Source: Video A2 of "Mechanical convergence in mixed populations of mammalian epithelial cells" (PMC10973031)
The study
The authors measure forces in monolayers of cultured dog kidney epithelial cells (MDCK and MDCK-II), grown as one cell type or as a mixture of two. Traction force microscopy uses fluorescent beads on a soft gel to get the force cells exert on the substrate; Bayesian inversion stress microscopy then computes the stress within the monolayer.

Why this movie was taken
It belongs to the MDCK-II experiments with wild-type cells, E-cadherin knockout cells and a co-culture of both. Cells were treated with Mitomycin C to block division and confined to 1.8 mm fibronectin circles on a 15 kPa gel. The frames are computed maps of isotropic stress, not fluorescence: red is positive (tension), blue negative (compression), scale -2 to 2 ×10^4 Pa.µm. Three circles, a, b and c, are side by side; probably wild type, knockout and co-culture in that order, but the frames do not say so. Clock 24:00 to 48:00 (hours after seeding), one image every 12 min. Scale bar 500 µm.

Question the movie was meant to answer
How is isotropic stress distributed in each monolayer over time, and how do the three conditions compare?

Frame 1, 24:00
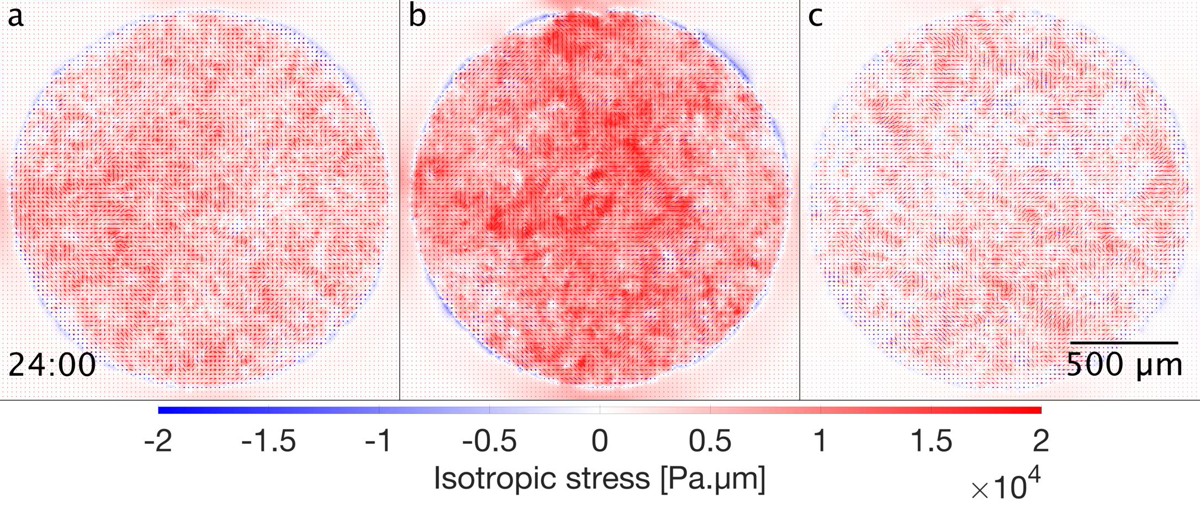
Each circle holds an epithelial sheet of MDCK-II cells, whose actomyosin pulls on the gel through integrin adhesions and on neighbouring cells through cadherin junctions. Because these pulls must balance, tension inside the sheet can be inferred from substrate traction. E-cadherin is the main junctional link, so knocking it out tests how the balance shifts between cell-cell and cell-substrate forces, and mixing the two cell types tests whether each keeps its own mechanics. With Mitomycin C blocking division, later changes should mostly reflect contractility, adhesion, movement or cell loss rather than growing numbers.

At 24 h all three sheets are already mainly under tension, so their cells are coupled and contracting. Sheet b is the tensest, with bands nearing the top of the scale; a is moderate and more even; c is weakest, with near-zero patches between tense domains several cells wide. If b is the knockout, losing E-cadherin has not abolished tension; stronger substrate adhesion and remaining cadherins (cadherin-6 is known in MDCK) could sustain it. The low tension in c would then not be a simple average of the two pure sheets. The thin compressive margin, clearest in b, may be partly an inversion edge effect, since faint stress also appears outside the cells.

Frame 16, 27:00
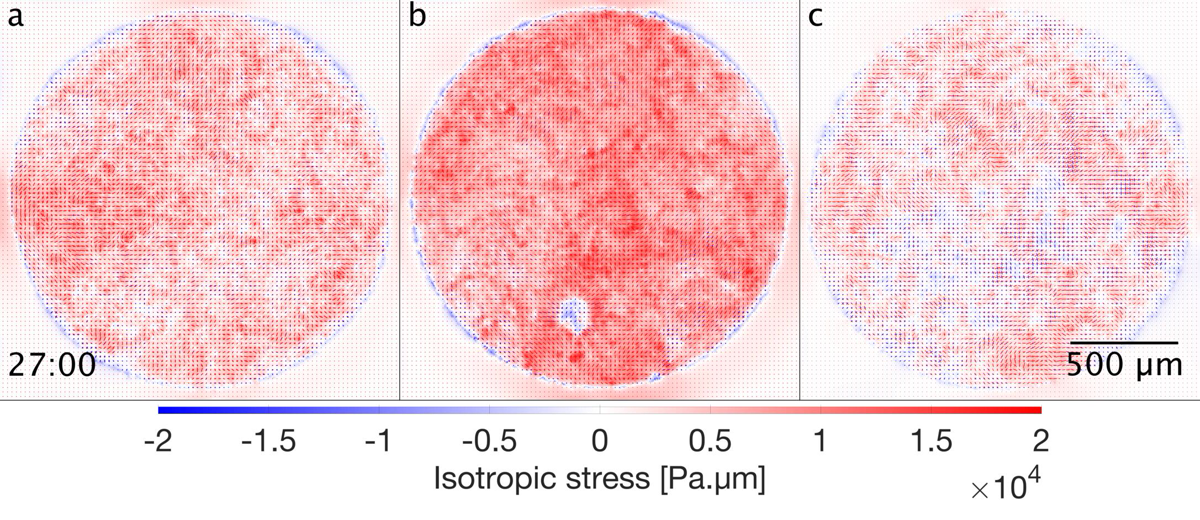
Sheet b holds high tension through these three hours, so its cells keep contracting strongly and passing load to their neighbours, although its average eases by about a fifth after 25:00. Between 26:48 and 27:00, in a single 12-minute step, a sharply bounded patch about 150 µm across, many cells wide, drops to near-zero or compressive stress. Just before, its cells were among the most tense in the sheet, so the loss strikes where load had concentrated. The patch may be a tear, as cells pulling on weakened junctions could separate and leave a gap that carries no tension. Local detachment, a fluid-filled dome (which MDCK sheets can form) or a local force-measurement error would look similar; persistence or widening would favour a tear.

Sheet a doubles its tension and matches b at 24:36, then relaxes to about half b's level by 27:00, so my 24 h ranking of a below b understated how much a fluctuates. Its rise and fall take about an hour each way or longer, which fits a pulse of contractility better than single-frame noise. Sheet c also strengthens at 24:24-24:36 but stays weakest, and its centre now mixes weak tension with mild compression. Slow drift in bead tracking could contribute to these sheet-wide swings.

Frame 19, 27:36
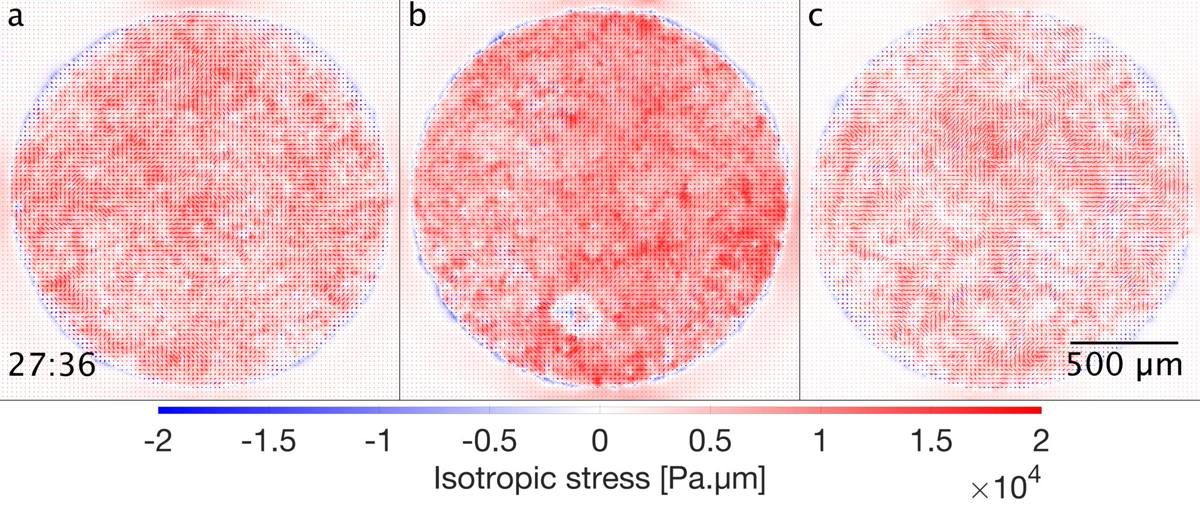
In sheet b the unloaded patch has persisted and widened, from roughly 150 to about 200-250 µm across, while most surrounding cells stay strongly tense. This favours a growing tear: once junctions or adhesions fail, contracting neighbours could pull the gap's edges back. A spreading dome or detached area remains possible, because stress maps do not show whether cells are still there. Mixed weak stress inside the patch does not settle it, since inversion assumes a continuous sheet. The rest of b is slightly less tense than at 27:24, but this is within its fluctuations, so I would not credit the patch with relieving the whole sheet.

Sheet c rises, falls back, then rises again to widespread moderate tension, replacing much of its mildly compressive centre. Its cells could be contracting together, but reversals within 12 minutes across so many cells make bead-tracking or reference error a serious alternative. Weak tension in c is therefore not a steady state, although b remains the tensest.

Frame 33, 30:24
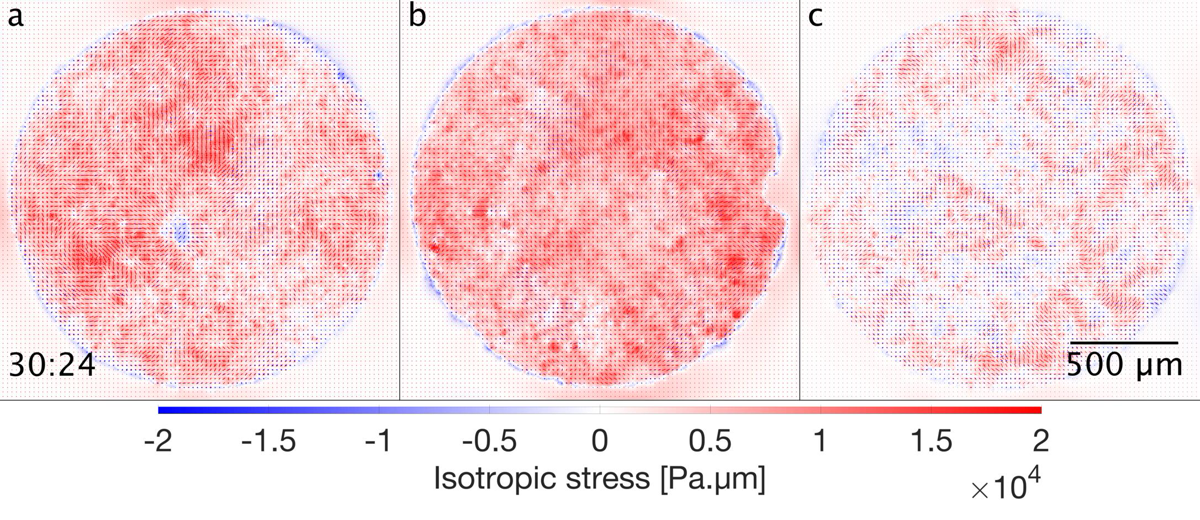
Sheet b's margin is now pulling inward at one site. A slight indentation appears by about 28:36-29:12, and by 30:24 it is a notch 100 µm or more deep and 200-300 µm wide with tense cells beside it. Probably edge cells lost their hold on the fibronectin and their contracting neighbours drew them in; cell loss there is an alternative.

Meanwhile b's interior patch stayed unloaded until about 29:24, then regained only about half of the surrounding tension by 30:24, its edges blurring into weakly loaded cells. This weakens my growing-tear reading, since widening did not continue. Cells may be closing a gap by crawling or actin-cable contraction, but a dome settling back onto the gel would also restore load.

Sheet a becomes uneven. At 30:12 a compact, strongly compressive spot about 80 µm across appears among cells under only ordinary tension; by 30:24 it is weaker and broader, about 100 µm, beside strongly tense domains. A compact spot that spreads as it weakens could be a small gap or lifted area opening, an extruding cell, or a tracking error. Sheet c slackens, partly regains tension by 30:00, then drops again to mixed weak tension and compression, so it fluctuates without a settled trend.

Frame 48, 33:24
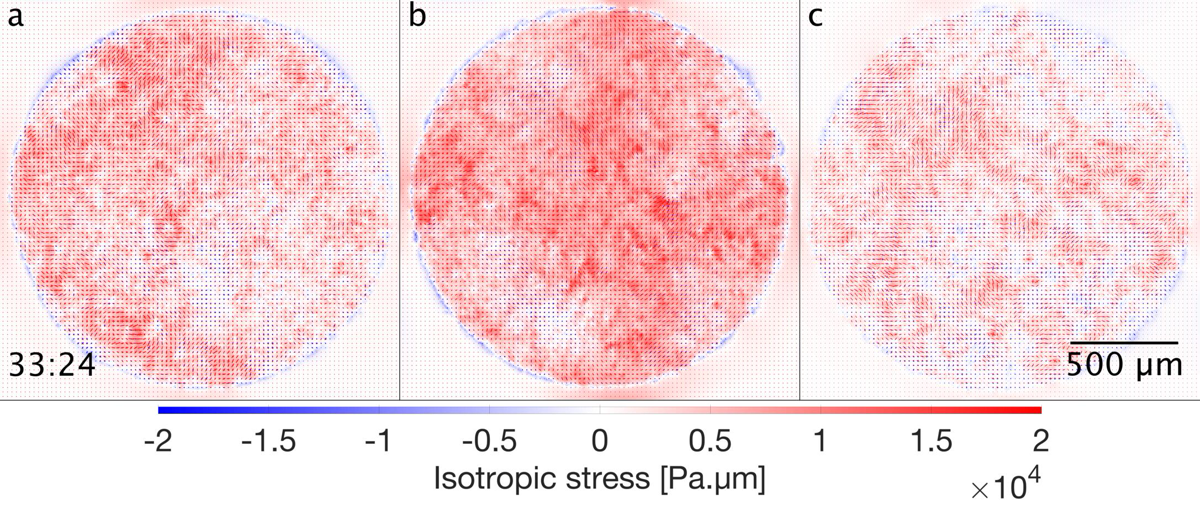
Sheet b repairs its edge without losing its overall tension. The notch deepens to roughly 250 µm by 31:48-32:00, with strongly tense cells beside it, then narrows and is almost gone by 33:24, leaving only slight margin irregularity. Cells at the gap probably regained adhesion to the fibronectin and crawled back over it, perhaps aided by an actin cable; Mitomycin C makes filling by division unlikely. The inward pull was therefore reversible, although the maps cannot show lamellipodia or cables. The site of the 27:00 patch does not recover as well: it stays weakly loaded through 33:24, so load is still unevenly shared.

Sheet a's spot loses its compression by 30:48 but leaves an unloaded area that broadens by 31:24 before refilling toward 32:36. A second, smaller compressive spot sits at a's margin from about 30:24 to 31:48 and is gone by 32:12. Recovery within two hours suggests temporary relaxation or loosened adhesion more than a lasting tear.

Sheet c loses almost all its tension at 31:36, in one 12-minute step, and mild compression spreads over much of the circle. It recovers gradually, through a broken compressive zone at 32:00, to patchy weak tension by 32:24. The cells may have relaxed together, but so abrupt a loss could include reference error. Sheet b is still the tensest.

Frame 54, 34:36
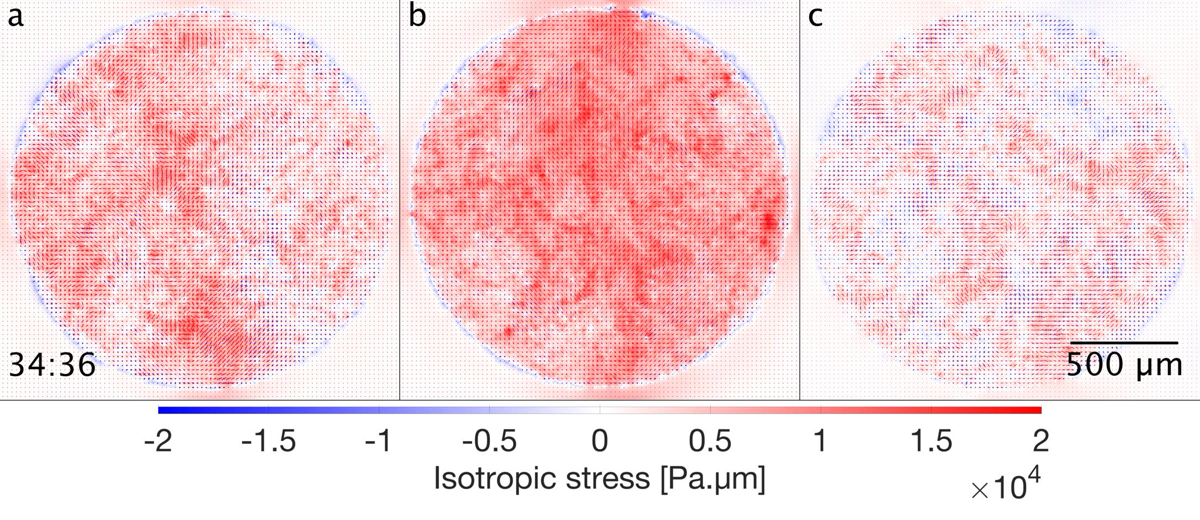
Sheet b has restored its edge and now carries its load more evenly. The last irregularity at the old notch smooths out, and the site of the 27:00 patch rises from about a fifth to most of the surrounding tension between 33:48 and 34:36, so its cells needed roughly seven and a half hours to carry load again. From about 34:12 a small, strongly tense focus builds at the margin not far from the former notch. Edge cells there have probably gripped the fibronectin firmly enough for their actomyosin to pull against it.

Sheet a shifts its load between groups of cells. Its low-tension region fills by 33:36, a weak to compressive zone appears beside the centre by 33:48-34:00 and then partly recovers, and a tense domain about 300 µm wide strengthens near the margin by 34:36. This reversibility again argues against a tear.

All three sheets weaken at 33:48 and strengthen at 34:00. Their swings have otherwise been unrelated, agreeing in direction no more often than chance, so this coincidence does not need a shared disturbance; each sheet probably has its own contractile fluctuation and measurement noise. Sheet c then slackens again into mixed weak tension and compression, and the b > a > c ranking holds.

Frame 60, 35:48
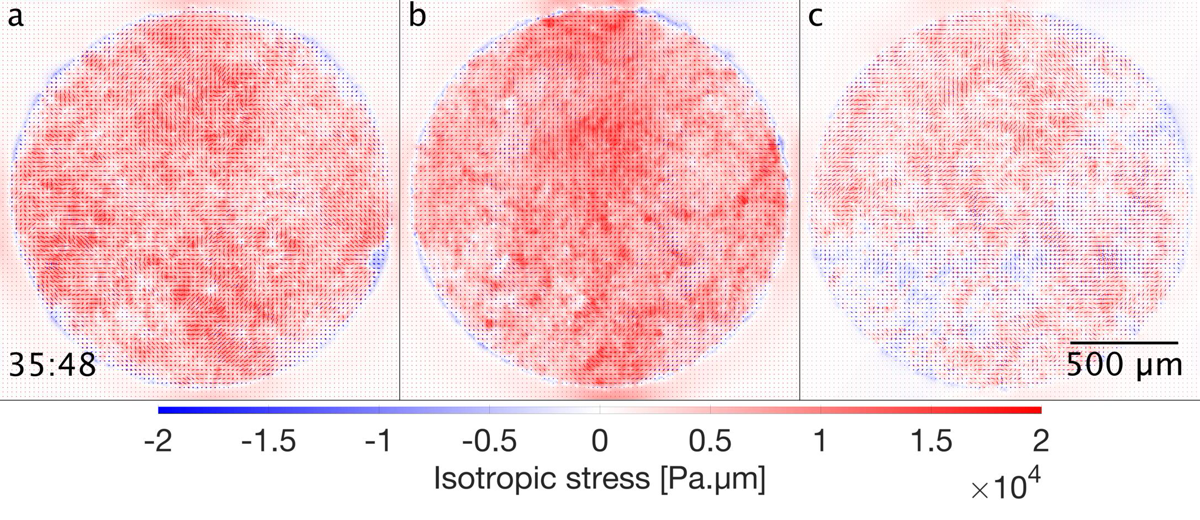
Sheet a raises its tension across most of its area, including the weak side, and by 35:48 it approaches b, which has eased slightly. Its cells are probably contracting more and sharing load more widely, since the rise builds over about 36 minutes rather than in one jump, though drift in the force reference could add to it. At a's margin, a compressive spot about 100 µm across appears at 35:24 and persists through 35:48. Edge cells there may be losing their grip on the fibronectin as their neighbours pull harder, but crowding or an edge error in the inversion is also possible.

Sheet b's margin focus weakens by 34:48, with only small tense spots afterwards, so my reading of firmly gripping edge cells is less secure.

Sheet c loses tension abruptly at 35:00. It then regains it mainly on one side, while the other keeps shifting weak or compressive patches, so its cells do not sustain a sheet-wide pull.

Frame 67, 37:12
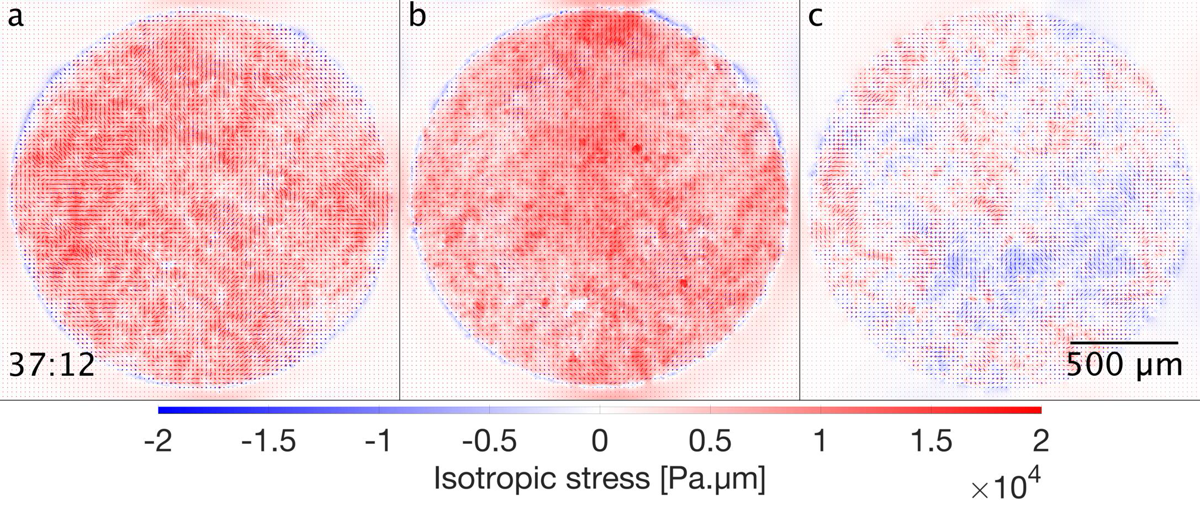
Sheet c is losing its weak sheet-wide pull, and part of it has moved into compression. Its tension thins from 36:00 into scattered domains. A compressive band about 400 µm long appears off-centre at 36:48, fades at 37:00, then returns in the same region by 37:12, broader and reaching toward the margin. Recurrence in one place hints that cells there are crowded or pushed by neighbours, or contract less. Because a and b stay tense, a disturbance shared by all three cannot explain it, but drift in c's own force reference could.

Sheet a reloads its margin: the compressive spot shrinks after 36:12 and is gone by 37:12, so the edge cells did not lose their grip for good. A weak zone between centre and margin also refills.

Sheet b stays strongly tense, with intense foci only one or a few cells wide. One lasts from 36:00 to at least 36:48, and others stand out at 37:12; they may be hypercontractile cells, although local bead-tracking errors could look alike.

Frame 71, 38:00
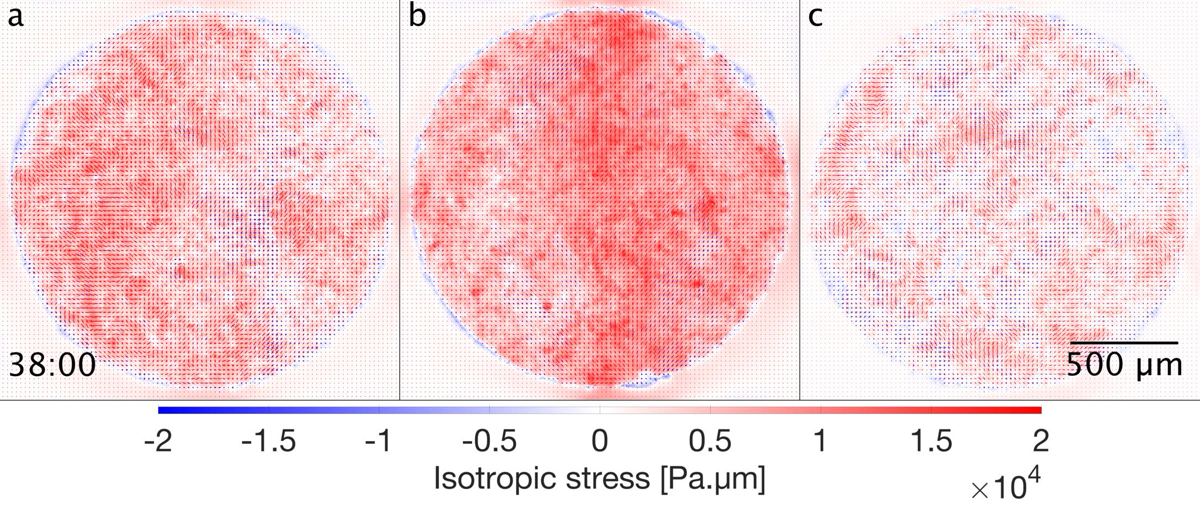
Sheet c recovers a weak pull across most of its area, so my reading that it was losing this pull and settling into compression was too strong. Its compressive band persists in broken form through 37:36, roughly an hour after it first appeared, then largely gives way to tension in a single step at 37:48. Crowded cells may have relaxed or their neighbours resumed contracting. Sheet b strengthens at the same moment but a does not, so a disturbance shared by all three does not explain the step; error in c's own force reference still could.

Sheet a loses load locally: a weak, partly compressive zone opens between centre and margin by 37:36 and spreads toward the edge by 38:00, beside cells that remain tense. Reduced contractility or adhesion is likelier than a tear, given earlier recoveries.

Sheet b concentrates tension in a band running from margin to margin through its centre, perhaps a chain of well-coupled cells, though its straight alignment with the map axis makes inversion bias possible. One small focus persists from 37:12 while another fades, so hypercontractile cells remain plausible.

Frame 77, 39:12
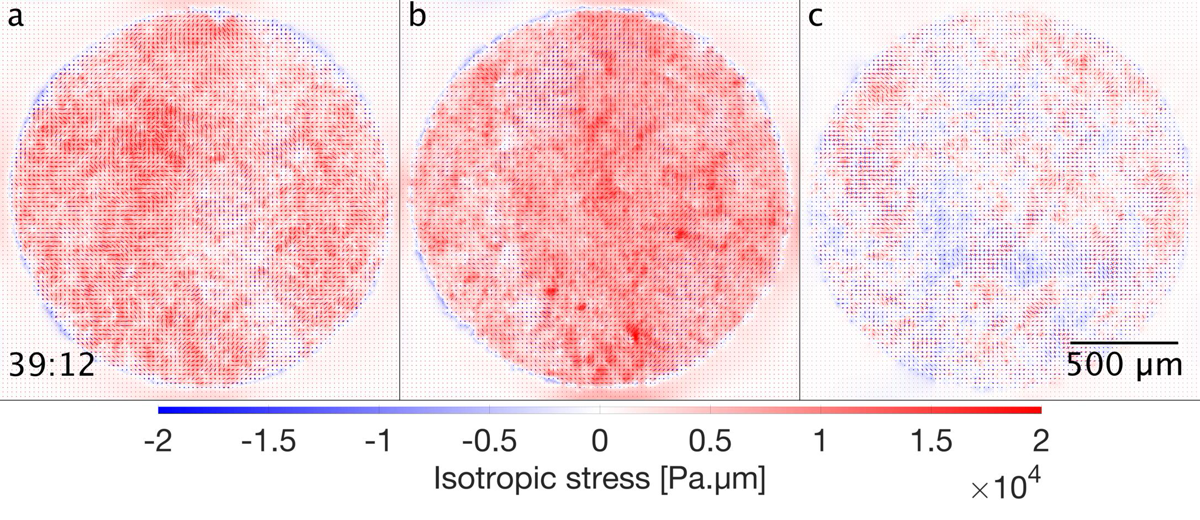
Sheet c again fails to hold its weak sheet-wide pull. Tension thins from 38:12, small compressive patches appear by 38:24 and partly recede, and at 38:48 an arc of tense cells still borders the weak interior. At 39:00 the arc collapses and a compressive zone about 500 µm across opens off-centre, still present but broken up at 39:12. Because a and b stay tense, a shared disturbance is unlikely. Cells there may be crowded or less contractile than their neighbours, but so abrupt and widespread a loss could also include drift in c's own force reference.

Sheet a partly reloads its weak zone by 38:24, then lets it slacken again by 39:00, which suggests cells there cycling between stronger and weaker pull more than a tear. From 39:00 it concentrates tension in a domain about 300 µm wide on the other side of the centre.

Sheet b's central band persists to about 38:48, then blends into the surrounding tension, so a stable chain of coupled cells looks less likely. Small foci strengthen near one margin from 39:00, consistent with locally hypercontractile cells.

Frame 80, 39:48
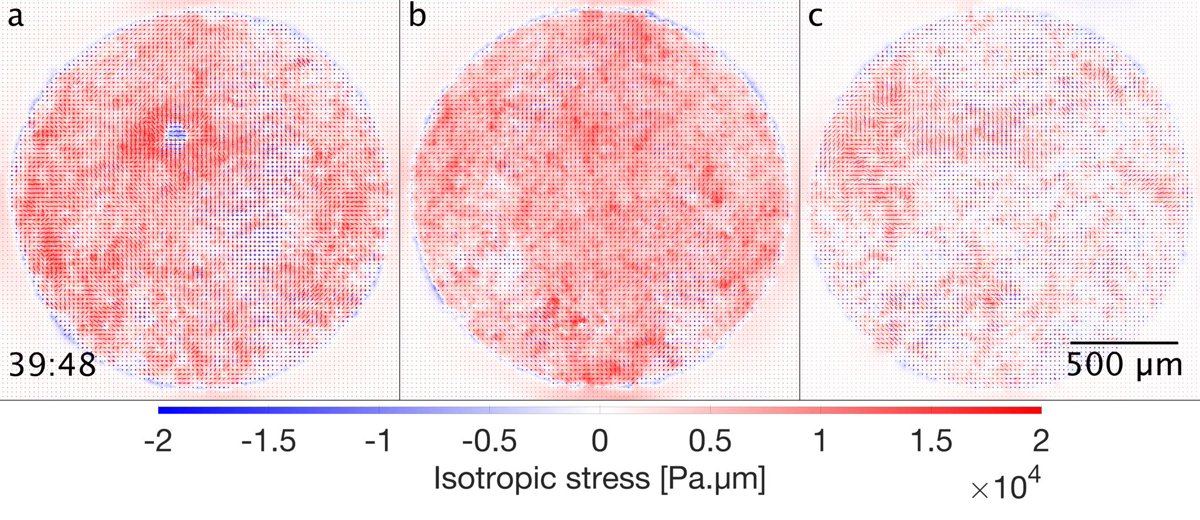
Sheet a may be starting to fail where its cells pulled hardest. Inside the tense domain seen at 39:12, a compressive spot about 50 µm across appears at 39:36 and reaches roughly 100 µm by 39:48, ringed by strongly tense cells. Load preceding the spot fits junctions or adhesions giving way and a small gap opening, with neighbours carrying the diverted tension. Cell extrusion, a dome or a local bead-tracking error remain possible. Elsewhere, a reloads its margin while a weak, partly compressive zone opens beside its centre, as it has before.

Sheet c's compression deepens at 39:24 into a band roughly 1 mm long, still present but weaker at 39:36, then gives way to weak tension by 39:48, strongest on one side. Recurrence in this region favours a local cause such as crowding or low contractility, but the abrupt reversal keeps reference drift plausible.

Sheet b stays tense; its small foci soften, so any hypercontractility there is short-lived.

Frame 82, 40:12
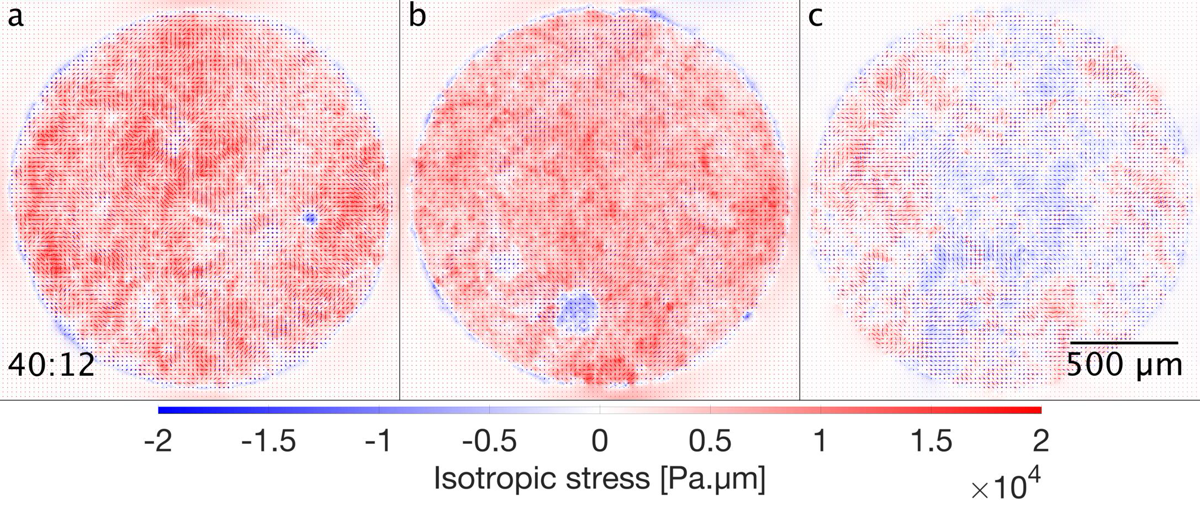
Sheet b abruptly loses tension at the very place where its 27:00 patch had formed. Small tense foci gather there by 39:48, when these cells are again among the most loaded in the sheet, and shrink by 40:00. By 40:12 a sharply bounded compressive patch about 200-230 µm across lies there, while the surrounding sheet stays tense. Overloaded junctions or adhesions may have given way, so I was too quick to dismiss those foci as merely short-lived. Return to one spot suggests a lasting weak point: poorly attached cells, an incompletely healed gap, an area prone to doming, or a defect in the gel or bead layer that disturbs tracking.

Sheet a does not fail further where its cells pulled hardest: its spot fades to weak, mixed stress by 40:12 as the tense ring softens, arguing against a spreading gap. A new compressive spot about 50 µm across appears between centre and margin.

Sheet c slides into compression again, starting on one side at 40:00 and covering most of its interior by 40:12, with tension left mainly near the margin. Because a strengthens meanwhile, the cause is probably specific to c: weaker contractility, crowding, or its own reference drift.

